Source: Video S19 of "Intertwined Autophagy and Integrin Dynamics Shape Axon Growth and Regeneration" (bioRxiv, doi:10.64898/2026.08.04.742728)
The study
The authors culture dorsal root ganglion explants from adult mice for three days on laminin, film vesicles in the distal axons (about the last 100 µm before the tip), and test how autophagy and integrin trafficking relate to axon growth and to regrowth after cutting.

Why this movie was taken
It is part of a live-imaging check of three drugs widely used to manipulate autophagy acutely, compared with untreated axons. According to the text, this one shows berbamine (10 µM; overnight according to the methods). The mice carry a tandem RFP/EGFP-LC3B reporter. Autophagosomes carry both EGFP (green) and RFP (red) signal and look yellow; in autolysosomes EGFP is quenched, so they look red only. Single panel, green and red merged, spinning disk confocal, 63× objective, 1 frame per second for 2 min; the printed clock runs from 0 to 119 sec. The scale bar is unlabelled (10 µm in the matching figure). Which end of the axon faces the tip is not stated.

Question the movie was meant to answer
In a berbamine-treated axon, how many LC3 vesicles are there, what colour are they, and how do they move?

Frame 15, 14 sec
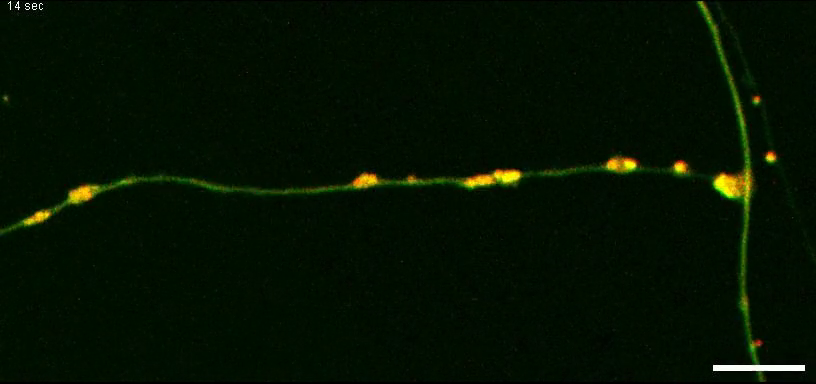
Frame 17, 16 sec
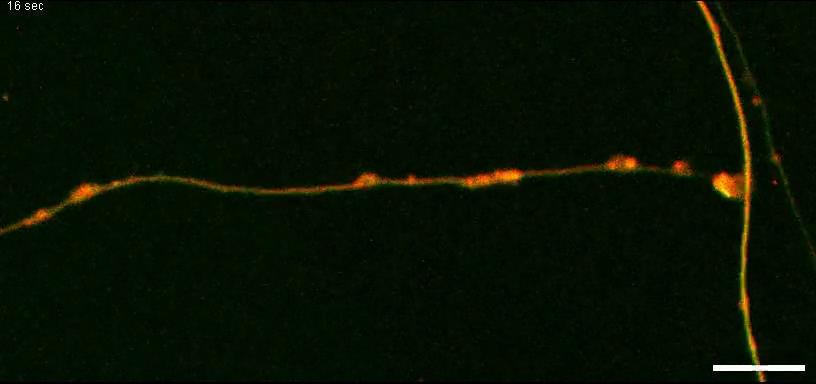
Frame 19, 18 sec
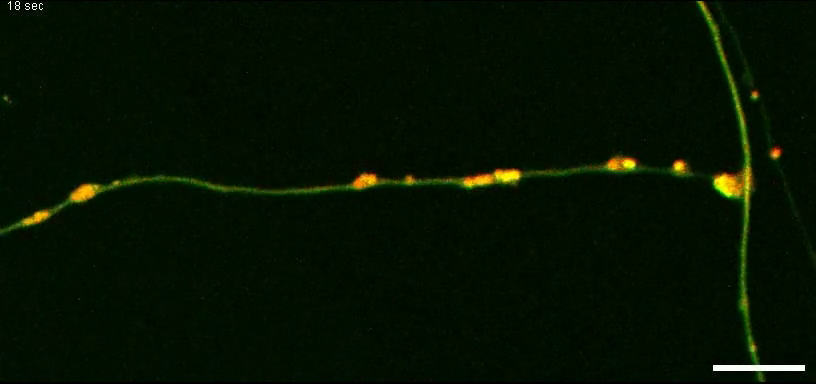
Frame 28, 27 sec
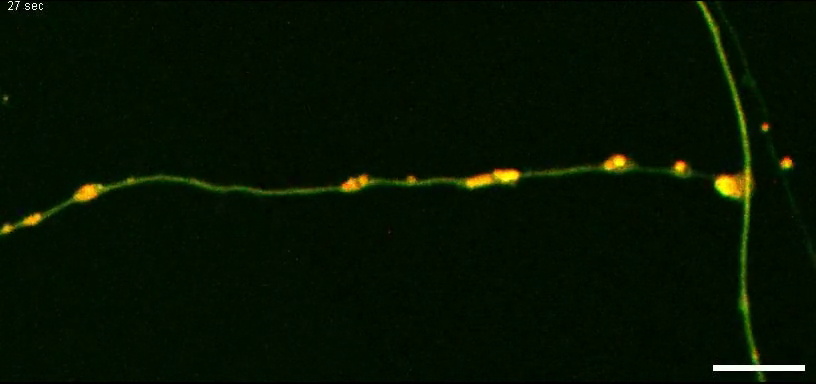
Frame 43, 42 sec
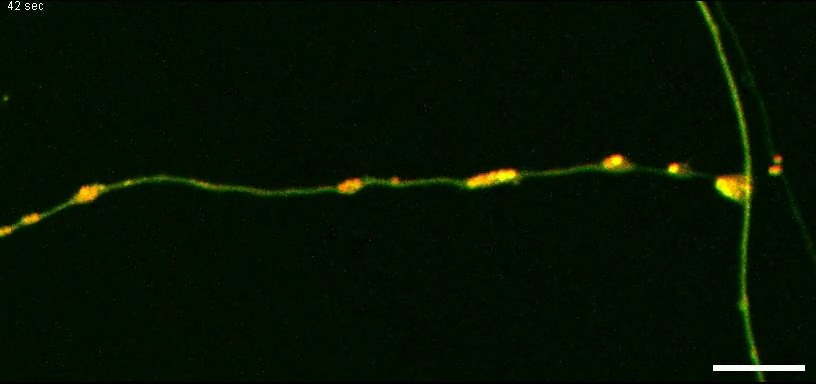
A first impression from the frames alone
The main axon may end at, or branch from, the crossing neurite; a terminal bulb there would make the outward runs retrograde. Seen: even after focus improves and a very thin neurite becomes visible, no continuation of the main axon appears on the far side of the crossing neurite. The shaft also becomes faint between the compact vesicle and the large immobile body at the junction. Most LC3 bodies lie in the half of the axon nearer the junction, and the clearest runs and the largest net shifts lead away from it. Established elsewhere: autophagosomes form largely at the distal axon tip and ride dynein toward the soma. Inference: the large body may be an LC3-loaded ending resting on another neurite, so 'outward' would mean toward the soma. A branch point, or the axon joining and running along the crossing neurite, would look the same. My notes called this a simple crossing and left direction undefined.

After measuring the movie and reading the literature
Filmed axon probably ends at the crossing neurite
The filmed nerve fibre probably ends in an autophagosome-filled swelling lying against another fibre, and the authors' own figure labels that side as the axon tip, so vesicles moving away from it are heading toward the cell body.

What could not be tested comes first. No polarity marker, cytosolic fill, z-stack or growth record exists for this axon, and one measurement leans against a clean ending: the crossing neurite is brighter above the junction than below in 4 of 4 time blocks and both channels, by roughly the signal of the axon's faint neck in green. The axon could therefore turn up along that neurite.

The observation itself holds. The main axon has no visible continuation across the crossing neurite. Signal straight ahead in the gap and beyond the thin neurite is within 0.6 grey levels of background, and 0.1 at r=35 to the lower right, whereas the very thin neurite reads 14-16. Close to the junction, and where the thin neurite lies in the way, the measure is less clean. The same arcs find all four arms at a real crossing in S20 (1 of 1 crossings, 5 of 5 radii). The shaft drops to under half its signal just before the junction, then widens into an immobile body 3-4 µm across. Triangular bodies also sit mid-axon in S16, so shape proves nothing, although the fixed berbamine axon in Fig. 7A does have such a tip.

Orientation is better settled. Fig. 8A shows this very field with kymographs marked 'Axonal tip' at the right, stopping near the junction body, and Methods define retrograde as movement toward the soma. Motion agrees weakly: 4 of 7 tracked bodies shift away by more than 10 px, 0 of 7 toward, yet none reaches the authors' 5 µm threshold. One vesicle runs away at about 1.3 µm/s, after creeping toward the junction; another near the left edge also moved toward it. None was seen to leave the body. The junction-side excess of LC3 is only 56-61% without the body.

I put 'junction side is distal' at 0.93, resting mainly on the authors' label, and 'the axon ends at this body' at 0.78. Turning along the crossing neurite is the main rival (0.14); a branch (0.05) or an out-of-plane continuation (0.03) is less likely.

Distal formation and retrograde transport of autophagosomes are established. What is left is a tip that appears to lie against another neurite, which the passages I read do not mention. That is one axon; contact, stalling and any effect of berbamine are untested. The finding usefully supplies a direction missing from the movie, but the source figure already gives it.

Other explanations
(a) The axon, or a thin extension past the body, turns up along the crossing neurite: about 0.14. For: brightness above exceeds below in 4 of 4 time blocks in both channels; the green difference at the junction (80-167) is about the neck's own signal (136-168); S16 shows an axon turning sharply at a triangular body. Against: within-segment scatter is 32-72 in green, no body was seen passing from one to the other, and a focus tilt or a second neurite would also give a step. Left would still be the soma side under the authors' label.
(b) The filmed axon is a branch of the crossing neurite, so the junction is proximal: about 0.05. For: a triangular body at a T looks like a branch point. Against: the authors' tip label; their imaging of the last 100 µm; the motion bias.
(c) The axon crosses and continues out of focus: about 0.03. Against: no trace through the focus change while a much thinner neurite is detected.
(d) Display or saturation artefact: cannot produce the absence at r=35-55 px; the S20 control passes. It does hide detail inside the body.

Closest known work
Nearest: the source preprint, Fig. 8A (opened). Same axon, right end labelled as tip. Left over: only the unremarked overlap or contact with the other neurite.
PMC5235353 (opened, passages): nascent autophagosomes form in distal axons and move retrogradely; vacuoles build up at terminals when this transport fails. Same direction rule; cortical/Alzheimer-model setting, no berbamine.
PMC5833711 (opened, keyword search for neuron/axon found nothing; abstract): berbamine blocks autophagosome-lysosome fusion in breast cancer cells.
PMC11455771, PMC5385568: abstracts only; distal formation and retrograde transport in neurons.

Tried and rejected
Body shape as proof of an ending: rejected, S16 has triangular bodies mid-axon. Brightness step as proof of joining: consistent (4 of 4 blocks) but not specific. Vesicle passage at the junction as a continuity test: uninformative, the body is too bright. Red dot at (775,182), bright only in frames 16-18: isolated, nothing links it to the body. Automatic tracking of the fast vesicle failed as it passed the blob at x about 88, so frames 76-79 and 83-84 were used.

